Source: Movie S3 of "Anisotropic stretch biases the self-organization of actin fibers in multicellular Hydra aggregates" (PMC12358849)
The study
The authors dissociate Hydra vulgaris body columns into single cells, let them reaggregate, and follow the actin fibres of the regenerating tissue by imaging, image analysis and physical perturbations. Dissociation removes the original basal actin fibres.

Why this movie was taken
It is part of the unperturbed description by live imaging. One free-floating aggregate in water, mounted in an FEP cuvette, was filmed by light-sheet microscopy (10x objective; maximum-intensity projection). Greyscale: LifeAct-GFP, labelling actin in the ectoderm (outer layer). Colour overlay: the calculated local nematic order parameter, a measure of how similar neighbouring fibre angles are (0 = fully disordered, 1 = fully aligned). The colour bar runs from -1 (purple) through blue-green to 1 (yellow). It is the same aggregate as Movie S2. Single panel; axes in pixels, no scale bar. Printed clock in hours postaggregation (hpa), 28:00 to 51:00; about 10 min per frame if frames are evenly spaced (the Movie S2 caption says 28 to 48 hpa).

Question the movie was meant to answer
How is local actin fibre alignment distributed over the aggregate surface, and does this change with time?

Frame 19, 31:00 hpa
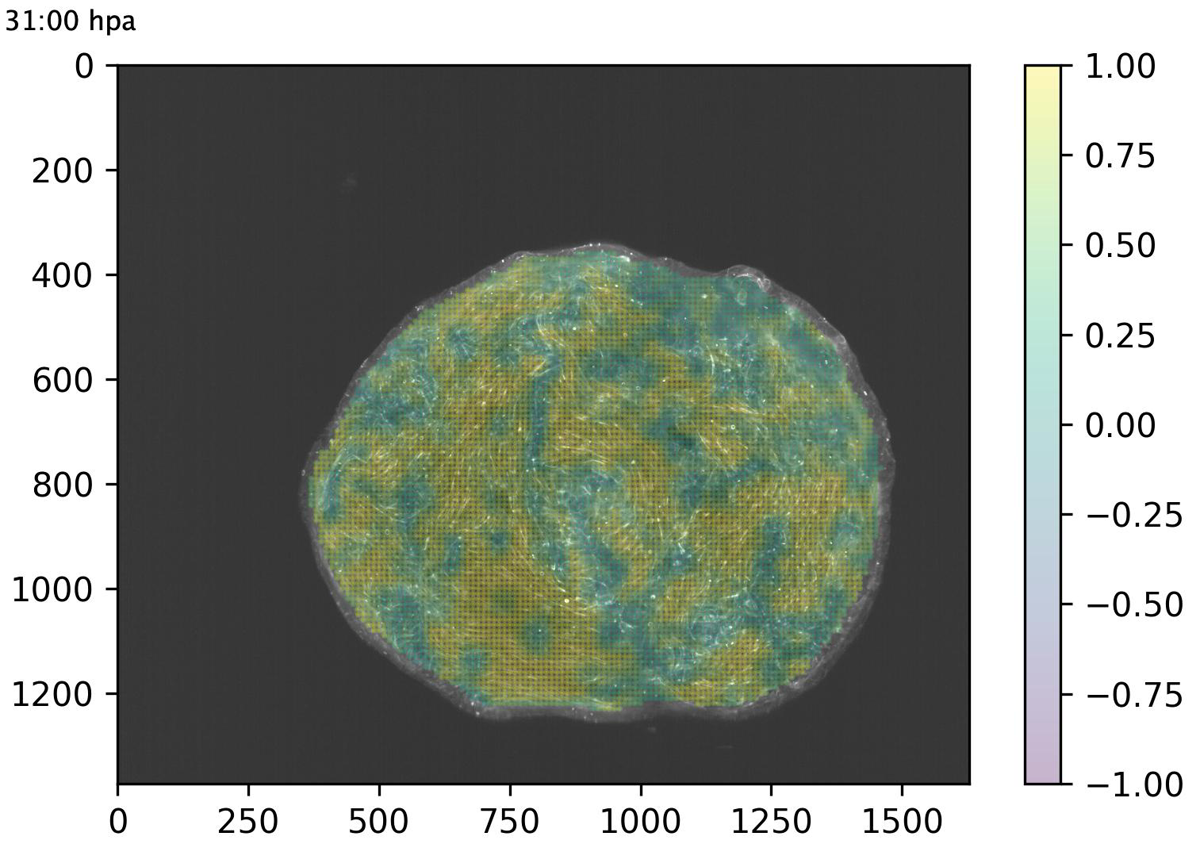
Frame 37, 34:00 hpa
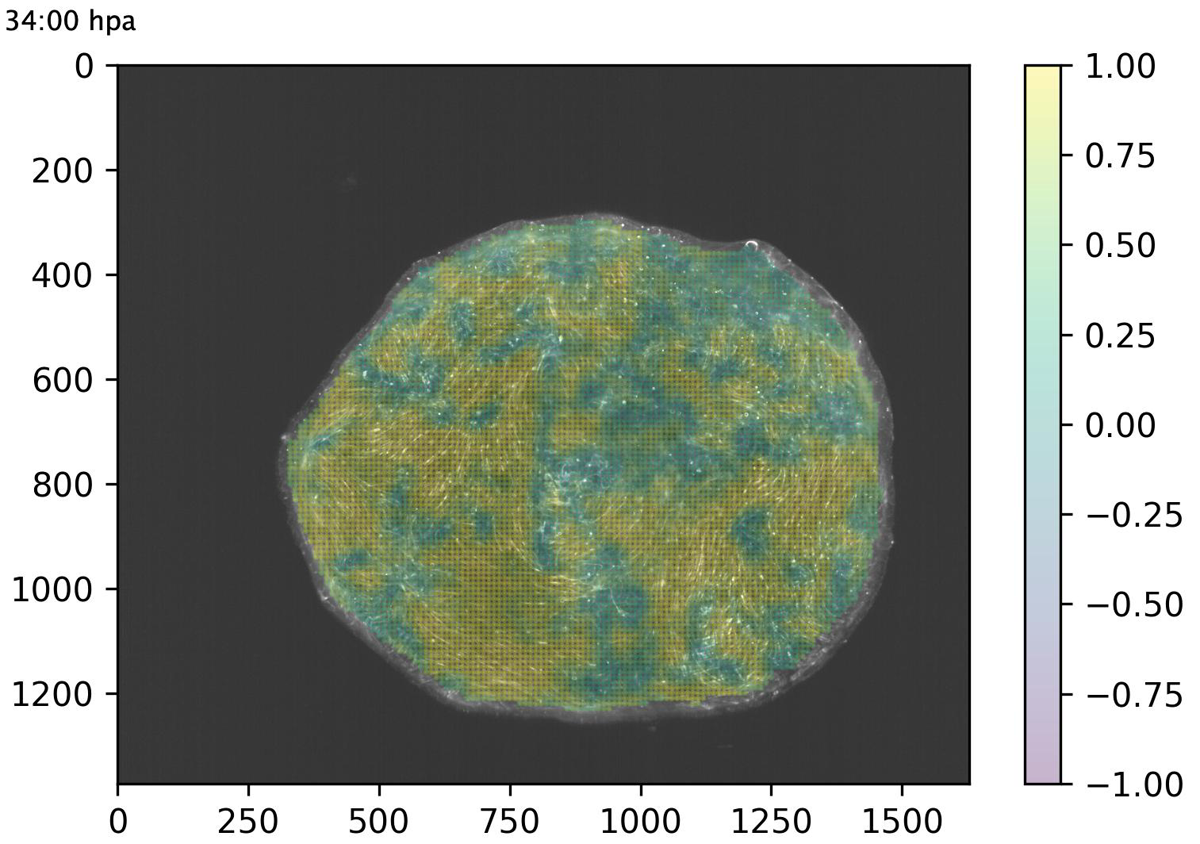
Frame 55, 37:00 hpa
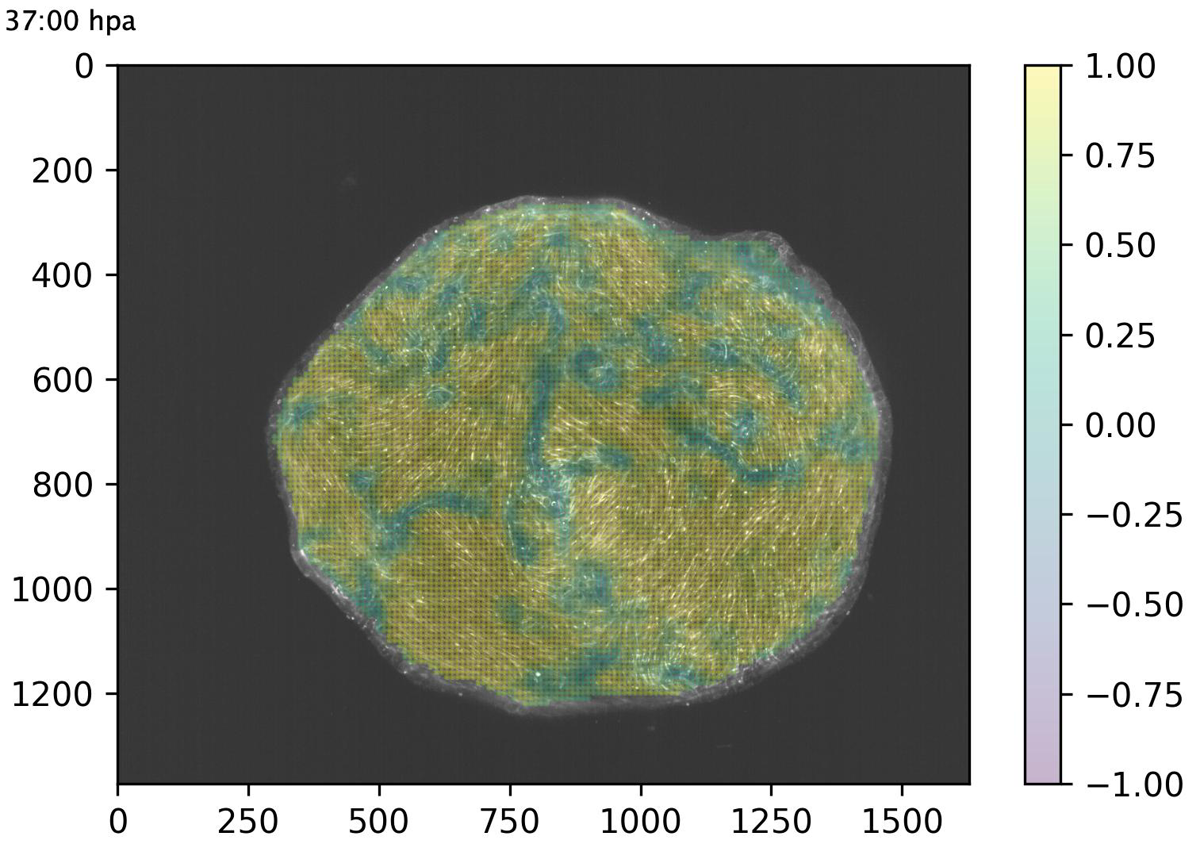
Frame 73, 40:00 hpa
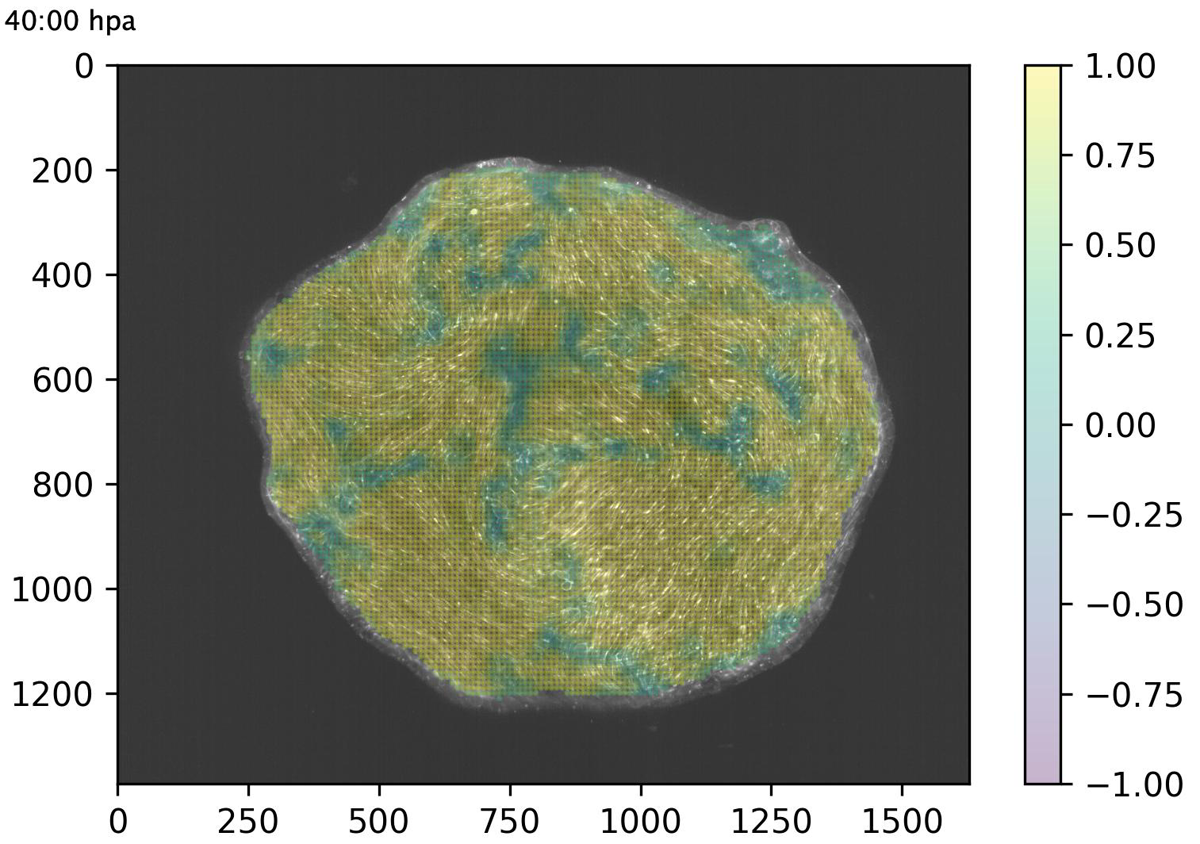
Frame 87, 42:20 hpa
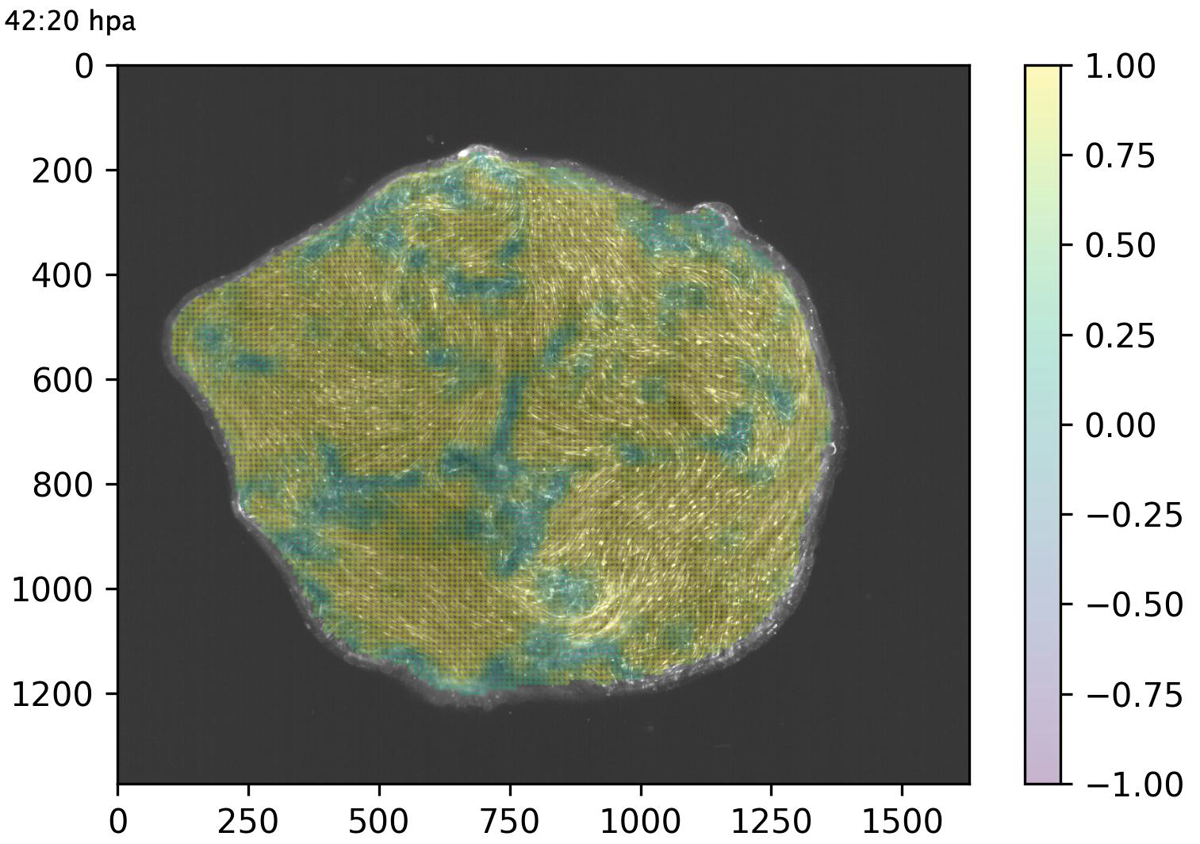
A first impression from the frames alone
Brief order losses repeatedly strike the same region, which later reorganises. Seen: broad low-order areas with blurred or dim LifeAct appear beside the upper seam at 34:00, 38:30 and 39:40, as a wedge reaching a dented upper pole at 40:20, and weakly at 41:00. Most recover by the next frame or two. The upper pole later becomes a peak and the adjoining seam stretch breaks up. The notes treat these as separate episodes; their repeated location is the new point. Established: in Hydra fragments, fibre contractions stretch tissue locally where the fibre pattern converges (PMC11925399). Inference: this could be a mechanical hot spot, compliant or repeatedly stretched, that helps remodel fibre direction or foreshadows a pole. Drops also occur elsewhere, so the preference needs measuring.

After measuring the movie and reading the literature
Brief order losses mostly mark local tissue contractions
In one ball of reassembled Hydra cells, 13 of 18 brief local losses of measured fibre order fell on tissue that was squeezed at that moment, and half of them (9 of 18) hit one central patch, but whether that patch is truly special or only best seen from this camera angle is not settled.

Hydra aggregates rebuild muscle-like actin fibres from disorder. The first reader saw fibre order briefly collapse near the top of a central seam and proposed a stretched hot spot foreshadowing a pole. Two cautions come first. Whether the site belongs to the tissue or to the viewing angle could not be separated: a lab-fixed window fits as well as a tissue-following one. And when the reader's own frames are left out, clustering of separate events is not significant (3 of 9 events, p 0.41).

The collapses themselves are real. Overlay order drops over 6-11% of the aggregate at frames 37, 63, 64, 69, 71 and 75; frame 79 is weak. Raw actin shows crumpled fibres and cell outlines, and the old pattern returns in the next frame.

They are mostly contractions. Following the tissue by optical flow, 13 of 18 large drops lie on tissue squeezed below 0.87 of its usual area, against 21% for random placement; only 1 of 18 lies on expanded tissue. A dark spot inside the main patch shrinks to between one third and two thirds at frames 37, 57, 63, 69, 71 and 92, independently of the flow. Whole-aggregate area stays steady. The link is not strict: 7 of 15 patch contractions leave order nearly intact and 2 of 10 order losses lack contraction. Six of ten contraction events shorten more along the fibres, three equally, one more across. Active contraction, calcium and the packing mechanism are untested.

Nine of 18 drops hit one patch. Over all events this clustering is unlikely by chance (7 of 14, p 0.0035), and a pixel-frequency test agrees, also held out, but that test counts neighbouring frames as independent. The reader's series mixes two places: 64 and 75 belong to the upper pole region.

The predicted consequences are not seen. The later pole lies well away, and fibres in the patch turn little more than elsewhere (20 versus 17 degrees).

In a second aggregate (S5) one patch chosen afterwards contracts six times, with strong order loss in frames 84 and 87, but across that aggregate area and order are unrelated (median r 0.007). S10 was not registered.

The source paper mentions reversible constrictions, and its Methods warn that packing at deflation may lower order artefactually and that neighbouring times cannot be compared; Fig. 2 and Fig. S2 do not show the local link. In fragments, repeated contractions stretch the future head (PMC11925399). What remains new is modest: in one aggregate, short order dips largely report local contraction, perhaps at a favoured site.

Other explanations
1) Stretched, compliant hot spot (first reader). AGAINST: 1 of 18 large drops on expanded tissue; patch area 0.56-0.69 at 37, 63, 69, 71. FOR: at 75 the patch was stretched (1.32), though the drop itself lay at the upper pole on tissue at 0.81; 82 looks dim and drawn out in raw actin but its measured area is 0.93. About 8% for the main site.
2) Foreshadows a pole or turns fibres. AGAINST: later pole maps to (174,55), patch to about (235,170), very roughly 0.4-0.5 mm apart (edge tracking is limited). Turning 19.7 deg in the patch, 16.9 elsewhere; rho 0.03, p 0.63. FOR: in one of three windows the patch turned somewhat more (14.1 against 9.8 deg, regional rho 0.11, p 0.07). The two pole-region drops (64, 75) are too few to test. About 10%.
3) Viewing geometry makes a central patch stand out. FOR: patch lies near the view centre and hardly moves until about frame 105; lab-fixed window fits as well. AGAINST: other angles at the same radius show less order loss (0.004-0.07 against 0.108). About 35% as the source of the apparent preference.
4) Focus, stack motion or illumination seam as cause of the drops. AGAINST: 30 ms per plane; no evident fixed edge; the spot itself shrinks. Frame 75, with dented pole and bottom rim affected, is the likeliest partial case. About 7%.
5) Random placement. AGAINST: p 0.0035 on all events; FOR: held-out p 0.41. About 20%.

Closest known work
PMC12358849 (source, opened): mentions reversible local constrictions in this very aggregate; what is left is the measured tie of local constriction to local order dips, and a possible repeated site.
PMC11925399 (nearest other paper, opened): in Hydra fragments, transient fibre contractions repeatedly stretch tissue at actin foci, large events about 1 per hour at the future head, duration 7 +/- 6 min. Same: short, repeated, local deformation. Different: there the repeated site is stretched, has inherited order and becomes the head; here it is compressed, in an aggregate, and does not become the visible upper tip.
Abstract only, not opened: PMC11740953 (compression, defects and heads), PMC8664257 (inflation stretching and Wnt3), PMC12286253 (axis review).
Four searches found no report of a recurrent contraction site in Hydra aggregates; work outside open access was not reachable.

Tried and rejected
Fixed illumination seam: none evident. Global deflation: area 0.99-1.04 at events. Simple dimming: spot area versus intensity only rho 0.21. One site for all the reader's frames: rejected, two sites. Future pole or fibre turning: no support. Lab-coordinate drop map: dominated by the moving left protrusion, replaced by the registered map. Tissue-fixed versus lab-fixed: tried, does not separate. Strict held-out clustering: failed, p 0.41. S5 as a full repeat: only partial. Flow tracking of the spot is off by up to 17 raw px before frame 70.

